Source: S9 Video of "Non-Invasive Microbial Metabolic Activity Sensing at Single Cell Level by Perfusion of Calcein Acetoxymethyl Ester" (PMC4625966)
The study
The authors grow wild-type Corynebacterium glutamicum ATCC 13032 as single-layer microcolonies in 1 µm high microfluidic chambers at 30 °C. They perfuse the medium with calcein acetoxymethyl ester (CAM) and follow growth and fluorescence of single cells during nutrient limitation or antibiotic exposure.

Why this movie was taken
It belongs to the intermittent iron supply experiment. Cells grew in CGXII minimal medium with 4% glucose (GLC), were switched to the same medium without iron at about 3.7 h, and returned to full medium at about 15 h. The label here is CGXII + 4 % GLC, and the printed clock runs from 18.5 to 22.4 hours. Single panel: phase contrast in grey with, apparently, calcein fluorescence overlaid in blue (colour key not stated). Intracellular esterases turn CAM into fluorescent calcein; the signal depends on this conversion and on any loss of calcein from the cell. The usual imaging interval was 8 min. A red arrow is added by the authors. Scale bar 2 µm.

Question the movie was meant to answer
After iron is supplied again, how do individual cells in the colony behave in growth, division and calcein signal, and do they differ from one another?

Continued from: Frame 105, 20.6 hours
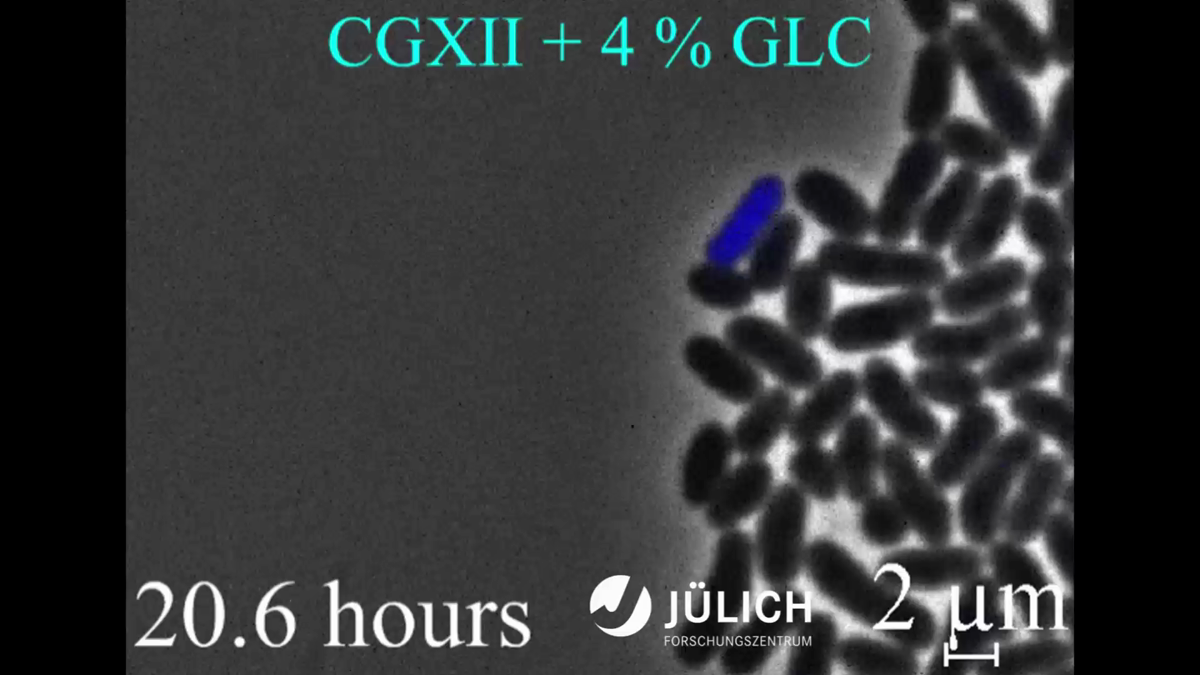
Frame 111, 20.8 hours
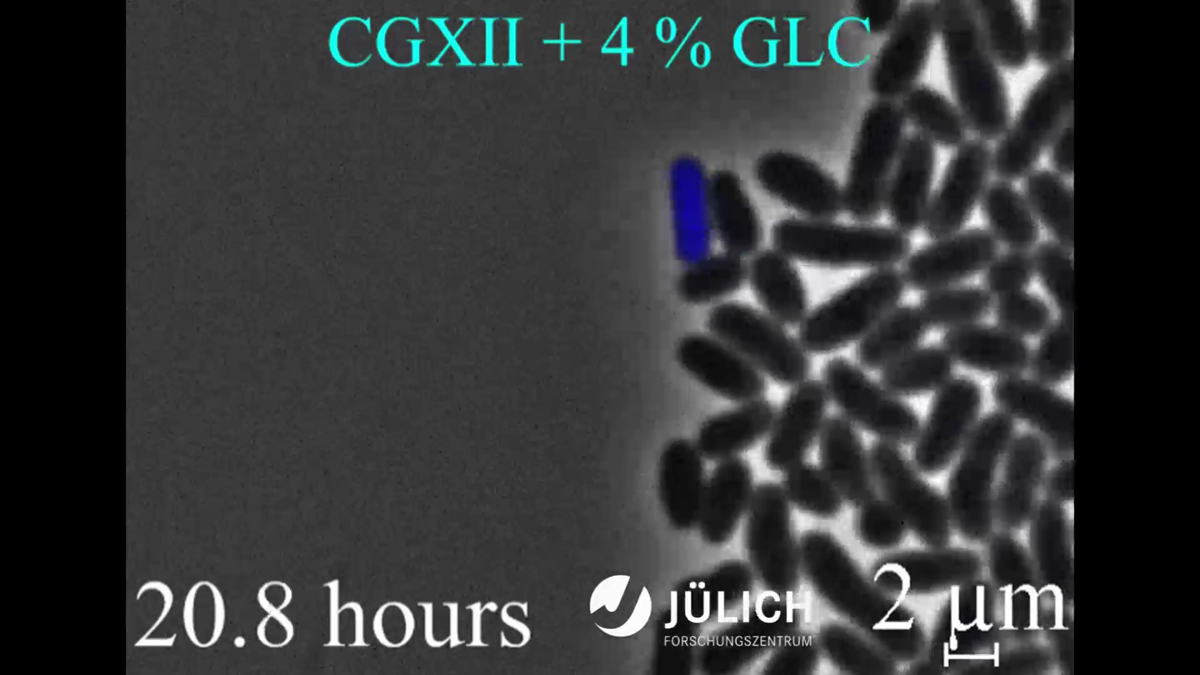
The bright cell is carried as part of a linked family group while still arrested. It and its sister's two daughters turn together by roughly 40–50° and move outward by about 2 µm within about one imaging interval, keeping their V arrangement and touching poles. Loosely abutting cells could be pushed round together, but such similar turns strengthen the case for unsplit outer wall joining all three. The push probably comes from colony growth behind them, since the short cell next to the group shifts and swings the same way.

Deeper in, a faintly tinted rod of about 4.3 µm becomes two angled daughters, and a neighbour apparently divides too, so growing cells keep completing cycles at low calcein. The 5 µm daughter of the late divider may have lengthened slightly.

About 2.2 h after birth, the bright cell remains near 4.2 µm and undivided. Its calcein is now about 30% below peak, falling no faster through this sharp turn than before it. The loss therefore looks like a slow drain or bleaching, and not a tear made by the jolt.

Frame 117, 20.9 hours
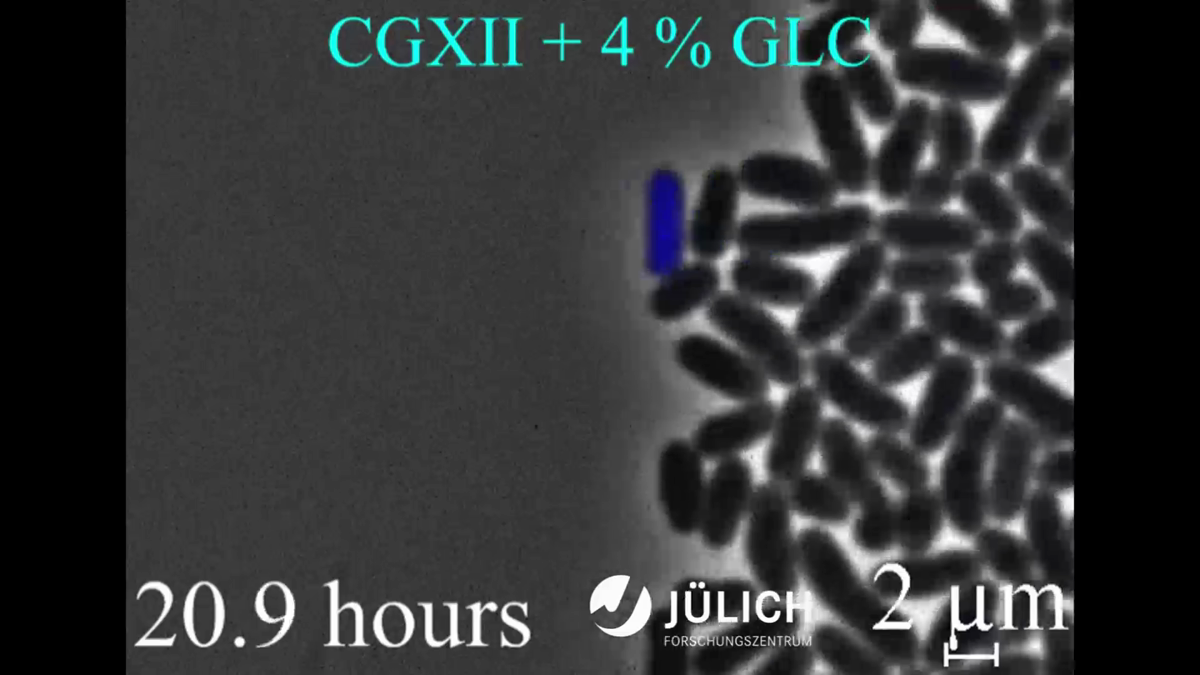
The arrested cell's family still behaves like a chain of cells hinged at their division poles, although not a rigid one. As the colony pushes outward, the bright cell shifts about 1 µm and turns only about 5°. Its inner dark relative swings by roughly 25°, so a gap opens between their flanks while the angle between the two dark siblings widens. Pole contacts persist in birth order, from bright cell to outer sibling to inner sibling, as flexible remnants of outer wall would predict. The similar turns at 20.8 h therefore overstated how stiffly the three are joined.

The push probably comes from growth and division deeper in. The 5 µm rod behind slides outward with little change in length, and the short cell beside it swings nearly crosswise. Two other faintly tinted rods appear to divide within one imaging interval, one of them unevenly.

About 2.3 h after birth the bright cell remains near 4.2 µm and undivided, and its calcein keeps declining, to about a third below its peak, although it is hardly turned in this interval.

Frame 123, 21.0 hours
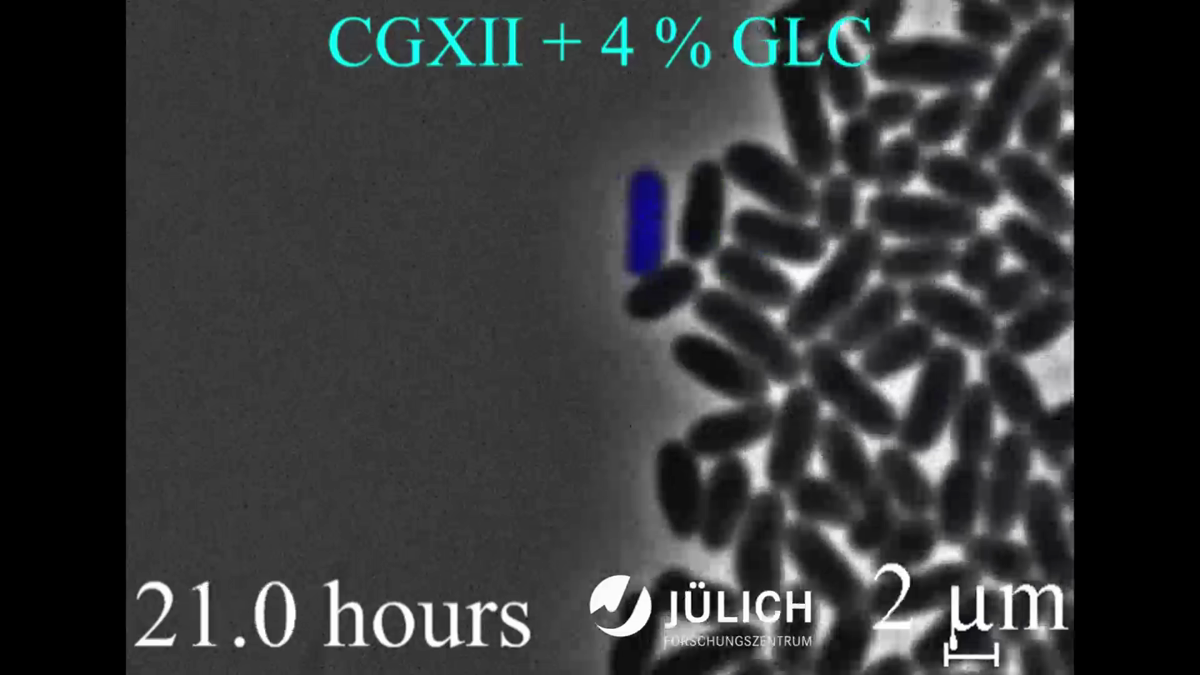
The late-dividing rod's larger daughter divides again only about 0.4 h after its birth at 20.6 h, too soon to have regrown much. Within about one imaging interval, this roughly 5 µm cell becomes an outer daughter of about 3.5 µm and a nearly crosswise inner one of about 2 µm. The original 7 µm rod has therefore yielded three cells in quick succession, so the uneven split at 20.6 h probably reflected two division sites maturing one after the other, more than one loosely placed septum. Growth may have outrun septation after starvation. In other work this species carries at least two chromosomes in every growth condition tested (PMC5461407), so a long rod would have enough DNA for three cells; DNA is not visible here.

A cluster of short cells just inward apparently gains another member by division, and a curved 5 µm rod deeper in seems to split too, all at low calcein.

The arrested bright cell is pushed about 0.7 µm outward with hardly any turn. About 2.4 h after birth it remains near 4.2 µm and undivided, its pole still meets its outer relative, and its calcein is now 35–40% below peak, still slowly falling.

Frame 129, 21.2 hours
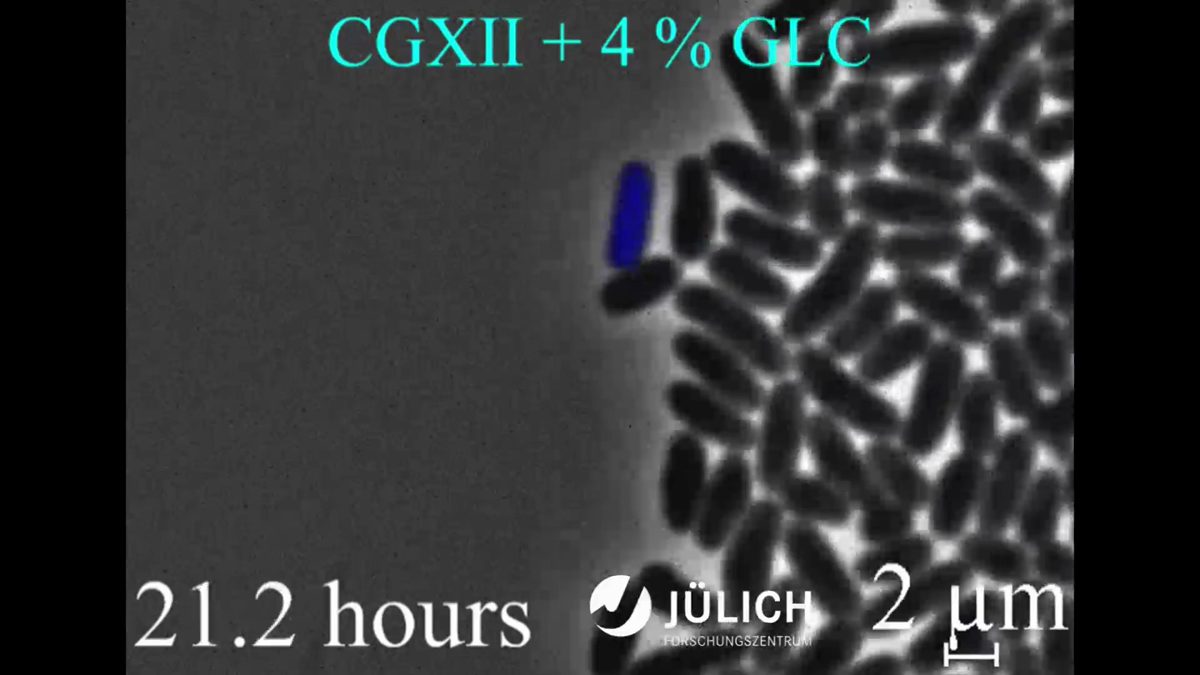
Growing cells mostly add length and repack in this interval, and no new division is clear, so the burst of V-snaps seen up to 21.0 h pauses for about one imaging interval. Growth and earlier divisions have evidently left cells loosely packed at sharp angles. Their neighbours now squeeze them into line: next to the late divider's daughters, a rim rod turns by roughly 45–50° to lie parallel to the rods above it, and a gap deeper in the colony narrows. The rods nearer the bright cell move outward by up to about 1 µm while others hardly move, so the expansion is uneven.

The inner dark sibling is now nearly 4 µm long, up from no more than about 3 µm after its birth at 20.5 h. The dark lineage has therefore carried its growth into another generation. The bright cell drifts outward with a turn of only about 5°, still touching its outer sibling. About 2.6 h after birth it remains near 4.2 µm and undivided, and its calcein has slipped to about 40% below peak. A falling signal in a cell that is not growing is loss, not recovery by dilution.

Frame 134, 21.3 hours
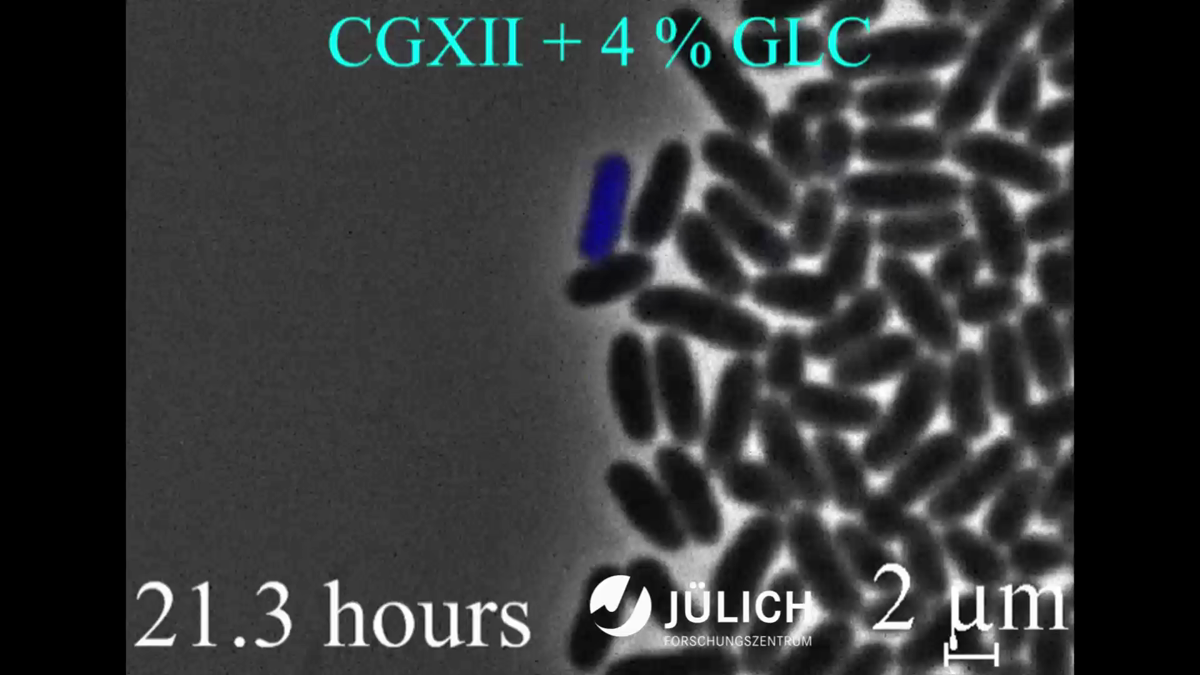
The burst of divisions resumes after a gap of one imaging interval, so the pause at 21.2 h was probably just chance timing among a few unsynchronised cells. Just behind the rim, a rod of about 5 µm becomes two similar daughters at roughly a right angle. A second rod nearby, also about 5 µm, apparently splits unevenly into cells of about 2 and 3.5 µm. All remain dim, so division still goes with low calcein.

These abrupt V-snaps, with growth behind them, probably shove the rim apart. Two rim rods swing by about 45–50° and move outward by up to 3 µm, opening gaps beside them. The alignment I described at 21.2 h was therefore short-lived: snapping can undo the order that crowding creates.

The bright cell is carried outward by about 1 µm with little turn, still touching its outer sibling, whose inner pole meets the inner sibling. About 2.7 h after birth it remains near 4.2 µm and undivided. Its calcein, at 40–45% below peak, is now falling only slightly, so production and loss are approaching balance again at a lower level.

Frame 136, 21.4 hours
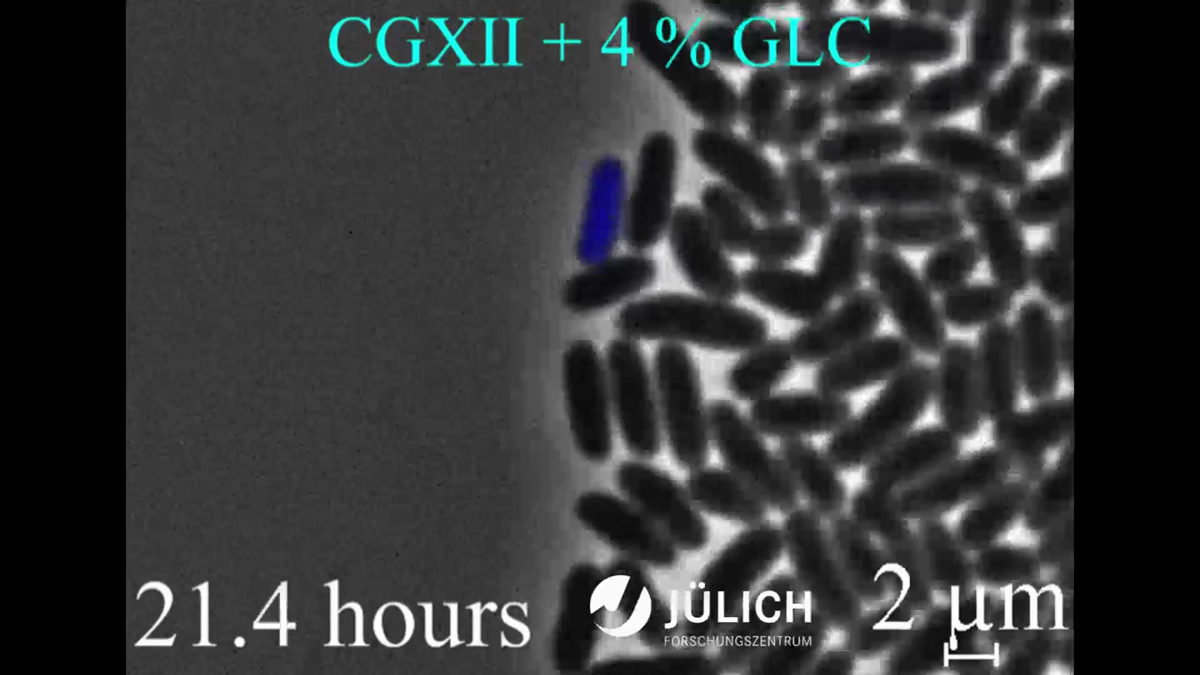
Division continues just behind the arrested family. Within about one imaging interval, a rod of about 4.3 µm next to the dark siblings becomes two angled daughters of roughly 2 to 2.5 µm, as expected for a V-snap. A long rod deeper in, about 6 µm, apparently splits too. The new cells stay dim.

Growth pressure now re-forms order at the rim. Three rods move outward by nearly 2 µm and line up flank to flank, the innermost turning by about 20–25°. Order made by crowding and disorder made by snapping therefore alternate within minutes. The short daughter of the uneven split at 21.3 h pivots by roughly 50–60° into the space left behind, so small cells are easily turned as neighbours shift.

The bright cell hardly moves, and its pole still meets the outer sibling. About 2.8 h after birth it remains near 4.2 µm and undivided. Its calcein has stopped falling and holds at a little over half its peak, so it still makes and keeps dye, but nothing in its growth suggests recovery.

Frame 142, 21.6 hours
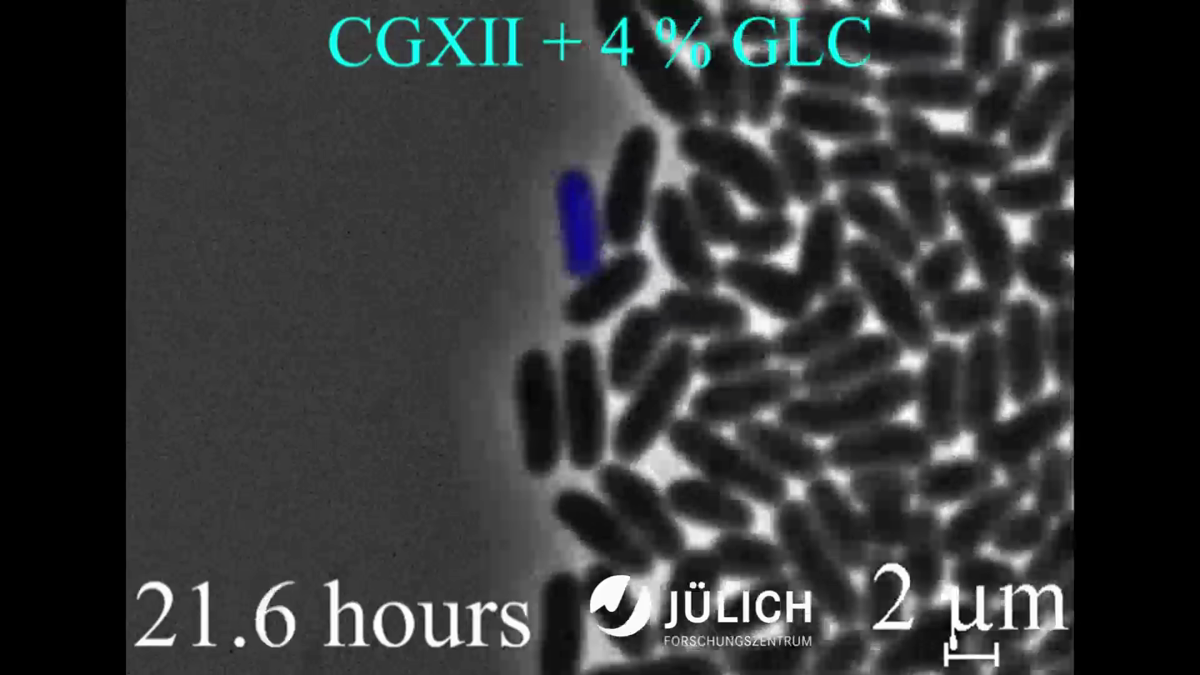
Snapping again undoes the order that crowding made at the rim, now right beside the arrested family. Within about one imaging interval, the rod next to the outer dark sibling, about 5.6 µm long, becomes two similar daughters of a little over 3 µm, sharply angled as in a V-snap. Its outer daughter swings toward the three rods aligned at 21.4 h. The innermost of these turns by about 45°, probably because the daughter pushes it, while the outer two stay parallel and move outward by nearly 2 µm. Both daughters remain dim.

The bright cell shifts about 1 µm outward and turns by 15–20°, with its outer sibling turning the same way by a similar amount. They still touch near a pole, consistent with residual wall but not proof of it. The inner sibling, about 4.5 µm, has reached roughly the length at which its mother divided, so it may soon follow. Three hours after birth the bright cell remains near 4.2 µm and undivided, but its calcein now rises by roughly a tenth, its first gain since 20.1 h. Steady bleaching could not reverse like this, so the cell's own production or loss has probably shifted.

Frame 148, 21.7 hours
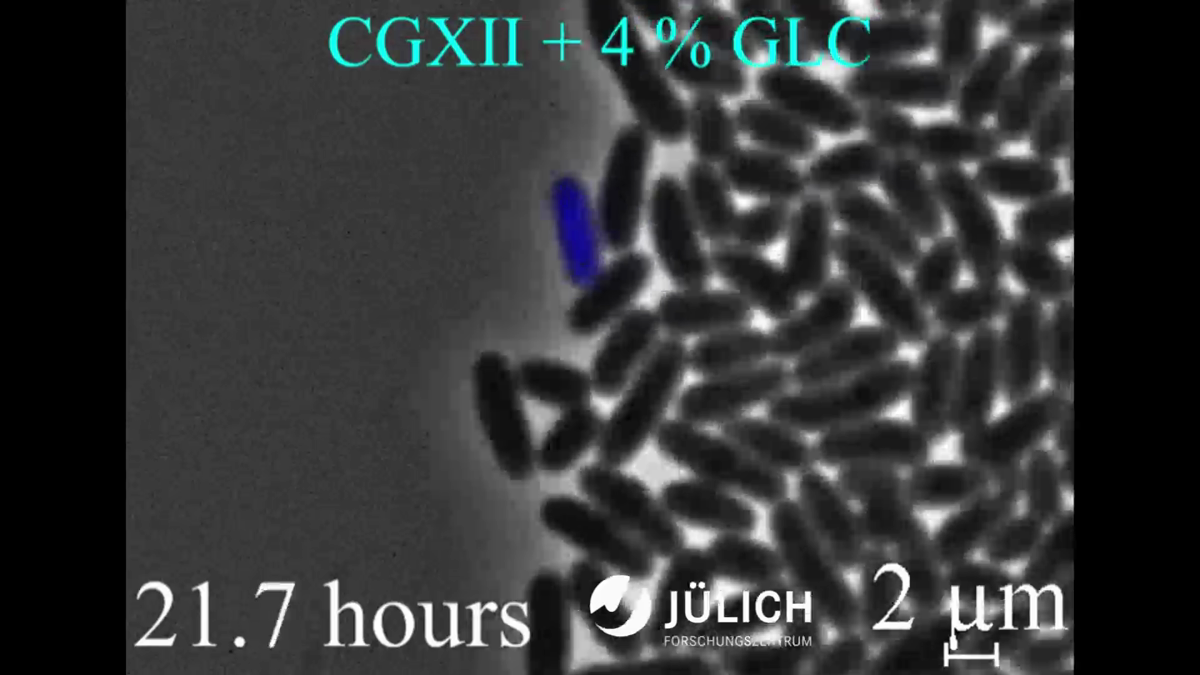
A V-snap now pushes the rim outward itself. Of the two rods left parallel at 21.6 h, the inner one, a little under 5 µm long, becomes two similar daughters of about 2.5 µm within about one imaging interval. Their V opens at about 70–80° toward the outer rod, which moves out by a little over 1 µm and tilts by about 10°, leaving a triangular gap between the three cells. Such sudden bending, probably from stored wall tension released at separation, can thus add to the slower push of growth. Further in, a curved rod of about 5 µm apparently splits too, into dim cells at a sharp angle.

The inner dark sibling, near 4.5 µm, has not yet divided as I suggested it might; length alone does not set its timing. The bright cell turns only about 5° and still touches its outer sibling. At 3.1 h after birth it remains near 4.2 µm and undivided, while its calcein rises for a second interval, again by nearly a tenth. It is refilling with dye without growing, so nearby divisions still bring no sign of its recovery.

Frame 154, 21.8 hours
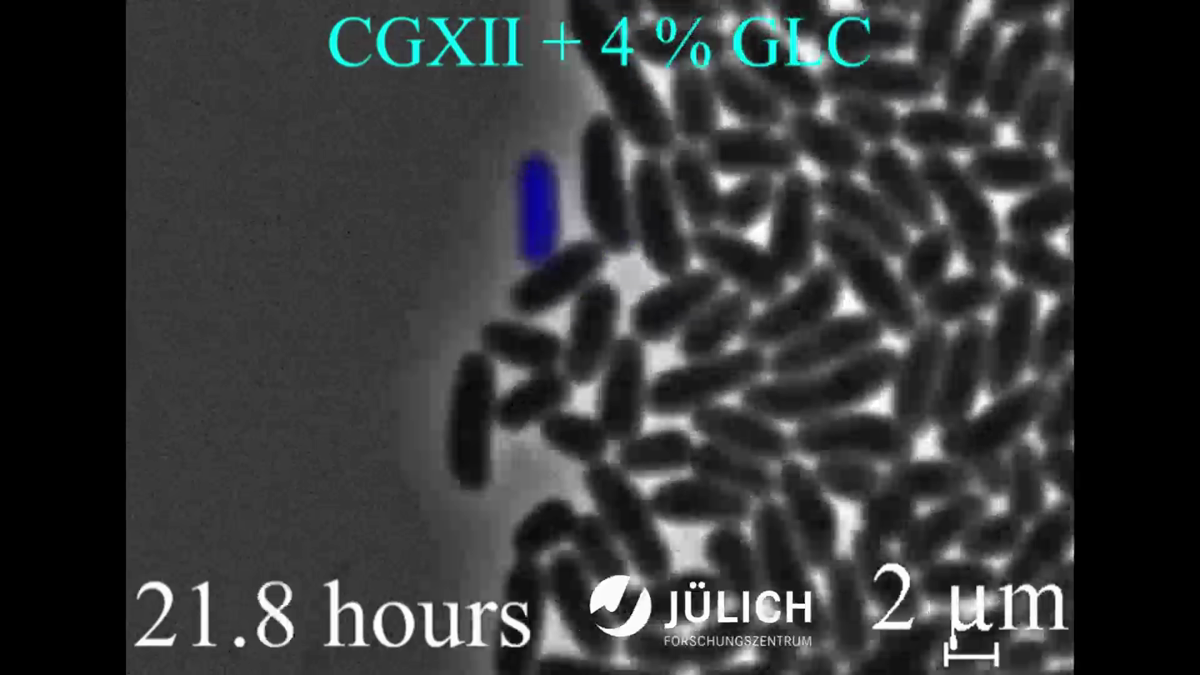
The arrested family still behaves like a hinged chain as divisions behind it drive the rim outward. Within about one imaging interval, a rod of roughly 5 µm just behind the rim becomes sharply angled daughters of about 4 and 2.5 µm. A similar rod further in apparently splits more evenly, and another rim rod seems to fold into an inverted V. All stay dim.

The bright cell and its outer sibling shift outward by about 1.5 µm and both turn about 10° the same way. The inner sibling turns some 15–20° the opposite way, opening a gap between it and the bright cell, yet its pole still meets the outer sibling. Flexible wall remnants would explain this, though contact alone is not proof.

The inner sibling now nears 5 µm undivided, but only 1.3 h after birth; its mother took 1.9 h, so it is not overdue. At 3.2 h, the bright cell remains near 4.2 µm and undivided, and its calcein is still climbing, about 20–30% above the low point of 21.3 h. The dim cells do not brighten with it, so a richer CAM supply or a display change is an unlikely cause.

